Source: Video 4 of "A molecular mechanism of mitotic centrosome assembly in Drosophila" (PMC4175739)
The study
The authors image GFP-tagged centrosomal proteins in living Drosophila syncytial embryos, and stain mutant larval brains, to ask how the pericentriolar material (PCM), the protein matrix around the centrioles, is assembled for mitosis. DSpd-2 and Centrosomin (Cnn) are two of the centrosomal proteins they study.

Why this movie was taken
It is part of a test of whether Cnn has a role in localising DSpd-2 to centrosomes. Two panels, both greyscale, show DSpd-2-GFP, with brightness reporting the amount of the fusion protein; the bright spots are centrosomes. Left ("WT"): embryo with Cnn present. Right ("cnn mutant"): embryo lacking Cnn. According to the methods, the mothers carried one copy of the DSpd-2-GFP transgene, in a wild-type or a cnn hemizygous mutant background. Frames are maximum intensity projections of image stacks, probably from a spinning disk confocal. There are 19 frames; no clock or scale bar is visible in the frames supplied, and frame interval and cell-cycle stage are not stated for this movie.

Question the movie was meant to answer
How is DSpd-2-GFP distributed at and around centrosomes over time, and does this differ between embryos with and without Cnn?

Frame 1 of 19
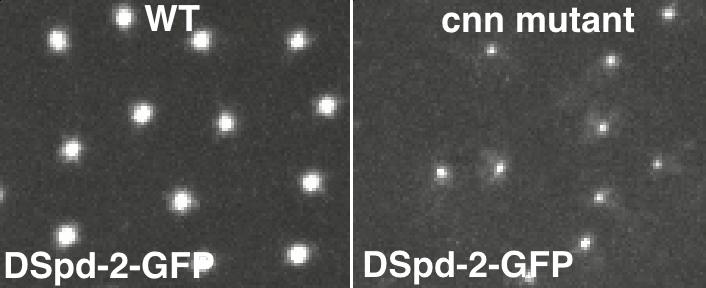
The syncytial fly embryo holds many nuclei in one shared cytoplasm, each served by centrosomes built from maternally loaded protein. A centrosome is a centriole pair wrapped in PCM, which recruits γ-tubulin complexes and organises the spindle's microtubules. Other work in this system indicates that DSpd-2 and Cnn are loaded around the mother centriole and spread slowly outward as a scaffold, with DSpd-2 helping to recruit Cnn and Polo-driven phosphorylation promoting Cnn assembly (PMC4533225, PMC3988887). The comparison here asks the reverse question: does Cnn help keep DSpd-2 in place once it has been recruited?

With Cnn present, each centrosome already holds a large, compact store of DSpd-2, seen as broad, roughly round, bright spots with fairly sharp limits and little signal in the cytoplasm between them. Without Cnn, DSpd-2 still reaches centrosomes, so its recruitment does not strictly need Cnn, but its bright core is only about half as wide, and probably marks the centrioles. Several cores sit off-centre in a faint, uneven haze, suggesting that DSpd-2 leaves the core but is poorly held around it. One frame cannot show that movement. Centres are saturated in both embryos and the two panels may not share a brightness scale, so the difference in width is safer than any difference in amount. The cell-cycle stage is also unclear.

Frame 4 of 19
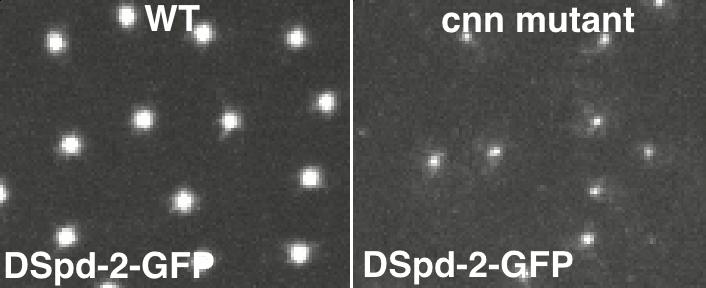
Without Cnn, the DSpd-2 around each centrosome is continually rearranging while the core stays put as a compact point. Around the core just left of centre, the haze lies mostly to one side at first, then shows a patch trailing below it, then fades to a weaker fringe. Its neighbours also change outline from frame to frame. This supports the earlier suggestion that DSpd-2 outside the centrioles is poorly held, probably being shed in clumps that microtubules and motors pull about. Because these are projections of faint signal, I would not trace individual fragments.

With Cnn, the centrosomes keep their large, rounded DSpd-2 stores. One centrosome right of centre grows a short tail by the later frames, so even this scaffold can be locally deformed or lose a little material, though most stays together.

The mutant cores drift together, more strongly in one part of the field, probably through cortical or whole-embryo movement. No centrosome visibly separates into two in either embryo.

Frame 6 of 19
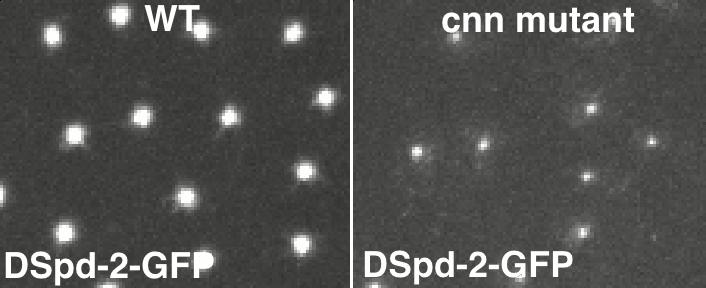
Without Cnn, DSpd-2 that has left the centrioles seems to come away from them altogether. The core below and right of the mutant field's centre starts with haze against one side. That haze then spreads outward, and by now the core is nearly bare, with a faint patch lying roughly two wild-type centrosome widths away on the same side. This is the clearest hint so far of outward loss rather than mere reshaping, although so faint a patch could also be changing focus or dispersing. The cores themselves persist, which fits a centriole-bound pool that does not depend on Cnn. Around the leftmost core, the haze shifts to a patch at its lower right. Both of these cores are moving up and left, so some of this material may simply be left behind by a moving centriole. The uppermost of the cores in the right half moves the same way but carries its haze mainly at its lower left, so lag may not be the only influence; local microtubule forces are another possible cause.

With Cnn, the tailed centrosome keeps its tail as a thinner, fainter streak while its body stays large and round. A Cnn-containing scaffold probably resists similar pulling, yielding only small pieces at its edge.

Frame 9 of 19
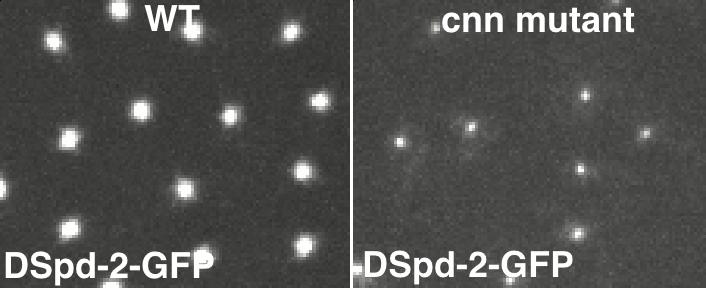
Without Cnn, DSpd-2 that comes away from a centriole does not return, while centrioles keep supplying a surrounding pool that is not retained. The patch beside the core below and right of the mutant field's centre stays recognisable for two more frames and ends nearly three wild-type centrosome widths from that core, with an empty gap between. Detachment is therefore more likely than a passing change of focus. The core just left of centre regains some haze, first trailing below it and then breaking into faint patches on several sides. The earlier fading there was therefore not permanent loss, and fresh recruitment probably offsets shedding, although focus changes could contribute. At the leftmost core, haze on the lower right becomes more diffuse and ends as a faint patch set apart from a nearly bare centre, a second example of apparent outward dispersal.

With Cnn, the earlier tail fades and that centrosome is compact again. Other centrosomes show only brief, faint wisps at their edges, with no obvious loss from their large stores, though saturation could hide modest changes. Cnn probably links DSpd-2 into a cohesive scaffold, so what leaves the centrioles accumulates around them.

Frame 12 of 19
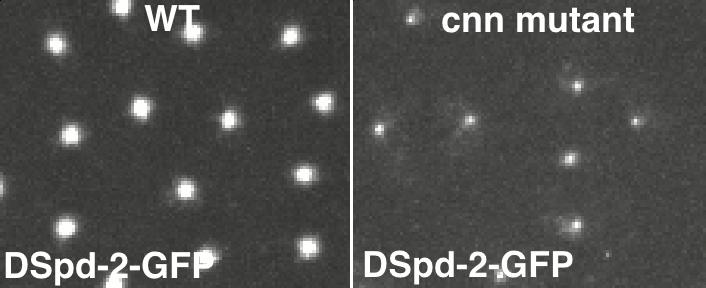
Without Cnn, the DSpd-2 around centrioles keeps being redistributed, as expected if it is released into surroundings that cannot hold it. The uppermost core in the right half of the mutant field starts with a thin, fairly even haze, which gathers on its left and upper left until part of it looks separate, without an obvious gain overall. The lowest core gains haze on its left, while the core just left of centre keeps diffuse patches on its left and lower left. At the leftmost core, the older patch becomes fainter and more distant as new haze appears on the upper right, consistent with repeated release, although focus changes remain possible.

That widening gap may not be outward flow alone: this core also moves up and left about three times as far as its nearest neighbour, so it could be leaving weakly attached material behind. The two have been drawing apart since the start and are now about one and a half times their original distance from each other. Microtubule pulling on centriole or fragments, or cytoplasmic flow, could contribute.

With Cnn, centrosomes shift slightly but carry their large DSpd-2 stores with them, as expected of a cohesive scaffold.

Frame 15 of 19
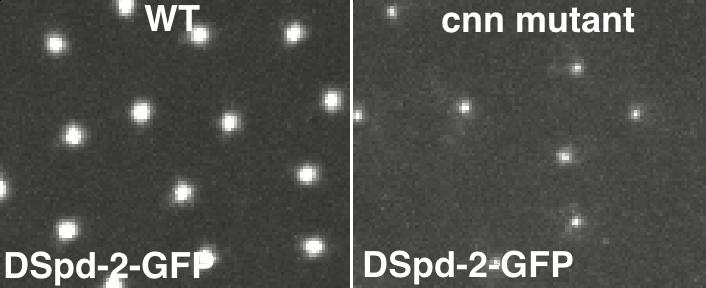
Without Cnn, DSpd-2 outside the centrioles gathers and scatters over only a few frames, now also around a core with little haze. The rightmost mutant core gains a brighter patch on its right side, which breaks into faint specks farther out and leaves a thin haze, about as much as the core carried before. The lowest core loses the haze on its left, but gains some below and above it, so there the pool is moved around the centriole more than it is lost. Cores behaving differently side by side suggest local, unsynchronised rearrangement rather than a field-wide focus shift or cell-cycle change.

The core left of centre moves upward with a curved, fading streak below it, as if material lags behind. Faint haze also lies to its upper left, ahead of its motion, so lagging cannot be the whole explanation; microtubule-based pulling may contribute.

With Cnn, centrosomes keep their large, compact DSpd-2 stores, with only fleeting edge wisps. Cnn therefore seems to matter mainly for retention, although the mutant's greater movement complicates the comparison.

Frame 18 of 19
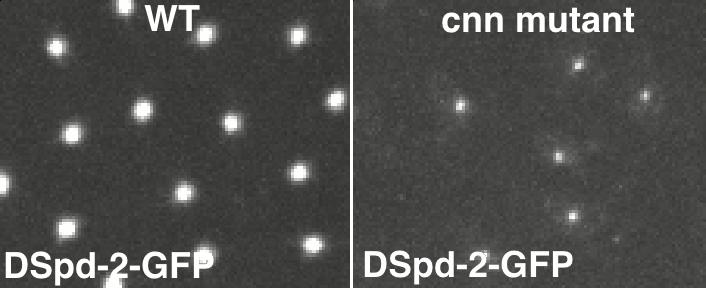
Without Cnn, centrioles can apparently rebuild a DSpd-2 haze after it scatters. The rightmost core, which had only a thin haze, now has a patchier, stronger one below it on both sides. That completes a modest gain, loss and regain around one core and favours continued centriolar supply over one-off loss, although refocusing could contribute. Because this core is moving upward, the new haze lies on its trailing side and may partly be material left behind. The core near the middle now has faint patches to its right and upper left, the second ahead of its slight leftward motion, which lagging cannot explain alone; pulling along several microtubules is plausible. The curved streak below the core to its left has mostly dispersed.

The mutant cores are also moving apart: the rightmost goes up and right while those on the left go leftward, two of them leaving the field. The leftmost core had nearly doubled its distance from its neighbour by the time it left, whereas neighbouring wild-type centrosomes keep nearly constant spacing. My earlier idea of whole-embryo drift therefore cannot account for all the movement; spindle or other cytoskeletal forces probably add to it, and the two embryos may be at different cell-cycle stages.

With Cnn, centrosomes also shift slightly, yet faint edge wisps come and go without visibly depleting their compact DSpd-2 stores, consistent with retention by a Cnn scaffold.

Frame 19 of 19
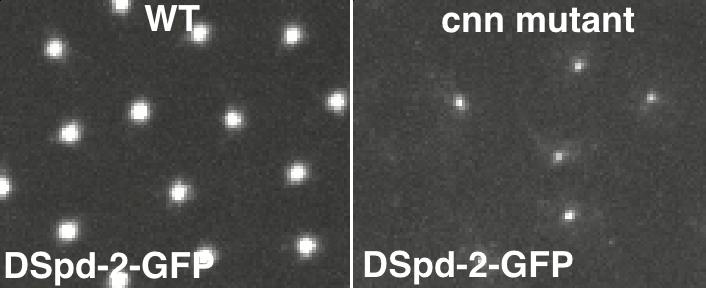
Without Cnn, DSpd-2 is still being pulled or scattered around the centrioles, and centriole movement alone cannot explain it. The middle core barely moves, yet the haze on its upper left draws out into a thin streak while a short patch stays on its right, which fits pulling along microtubules. In embryos with Cnn, however, DSpd-2 spreads outward even when microtubules are depolymerised (PMC4533225), so microtubules may shape this loose material without driving its release. The rightmost core loses part of its regained haze as it shifts right, and what remains lies mainly below and to its left, on the trailing side, so here lag is a sufficient explanation. Focus changes could still contribute.

With Cnn, several centrosomes move about as far as that rightmost core in this single step and keep their large, compact DSpd-2 stores. Over the whole movie, though, the mutant cores travel several times farther than most wild-type centrosomes, so movement remains a difference between the embryos. The mutant core that travels least still has only a faint, irregular haze, which argues against movement as the whole cause.

Overall, DSpd-2 reaches centrioles without Cnn but does not build up around them. Cnn probably provides the cohesion that retains outward-moving DSpd-2, as proposed from other work (PMC6733597), although the movie cannot separate weaker retention from reduced supply.

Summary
In the syncytial fly embryo, centrioles recruit DSpd-2, which in other work spreads slowly outward as part of the PCM scaffold (PMC4533225). No clock is visible, so times are frame numbers.

With Cnn, centrosomes hold large, compact DSpd-2 stores from frame 1 to 19. One grows a short tail around frames 4–6 that is gone by frame 9, and others show only brief edge wisps.

Without Cnn, DSpd-2 forms small persistent cores about half as wide, probably at centrioles, with a faint, changing haze. By frame 6 a patch has come away from the core below and right of centre, and by frame 8 it lies nearly three wild-type centrosome widths off. By frame 12, patches lie apart from the leftmost and uppermost cores. Over the movie, the uppermost core and the one left of centre lose about half their haze, while the lowest core keeps most of its own but shifts it from side to side. The rightmost core's haze strengthens at frames 13 and 18 and is thinner between and after, and at frame 19 a thin streak extends from the middle core. Neighbours change out of step, suggesting local release and resupply. The mutant cores also travel farther and spread apart, the two leftmost nearly doubling their separation by frame 15. Cnn probably makes the outer DSpd-2 cohesive, so that it accumulates.

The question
DSpd-2 distribution clearly differs. With Cnn it fills broad, stable, roughly round centrosomes; without Cnn it is confined mainly to small cores, with weak, irregular material that comes and goes. Frames 1 and 19 show that the difference lasts throughout; frames 6–8, 12, 13, 18 and 19 show the mutant haze changing. DSpd-2 therefore does not need Cnn to reach centrosomes, but needs it to build up or stay around them. Other work agrees: without Cnn, Spd-2 is described as dissipating rapidly rather than accumulating (PMC4533225), and Spd-2 flares appear when the PCM matrix is weakened (PMC6733597).

The answer is clear for distribution and partial for mechanism. Faint signal, possible focus changes, saturated centres in both embryos, a brightness scale that may differ between panels, and unknown cycle stage and frame interval prevent measuring loss or separating poor retention from reduced supply. The mutant's greater movement also adds lagging material. Only one embryo of each genotype is shown.

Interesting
First, mutant DSpd-2 forms directional streaks (left of centre at frame 14–15, middle core at frame 19). Microtubules or motors may pull weakly held PCM away, or moving centrioles may leave it behind: haze lies somewhat more often on the trailing side, but the middle core's streak forms while that core is still. With Cnn present, outward Spd-2 flux does not need microtubules (PMC4533225), so pulling may act only on material already loose. I am moderately sure of the streaks, less of the cause. Imaging microtubules alongside DSpd-2, then depolymerising them acutely, would test this.

Second, haze around the rightmost mutant core strengthens, thins, strengthens and thins again between frames 12 and 19, out of step with its neighbours. Centriolar supply may be steady but shedding episodic. My confidence is low to moderate, because the changes are small and refocusing could mimic them. Deeper, faster stacks with per-centriole tracking, plus photobleaching to measure resupply, would separate supply from shedding.

Third, a faint compact speck lies away from any core, below and right of the lowest mutant core, in every frame from 11 to 19. A similar speck drifts toward that place from farther right in frames 3–8 and may be the same one. It could be a detached fragment that stays intact, implying some cohesion without Cnn, but it is not seen leaving any core. I am fairly sure one object persists from frame 11, but not of what it is. Tracking photoconverted DSpd-2, with a centriole marker, would test its origin.

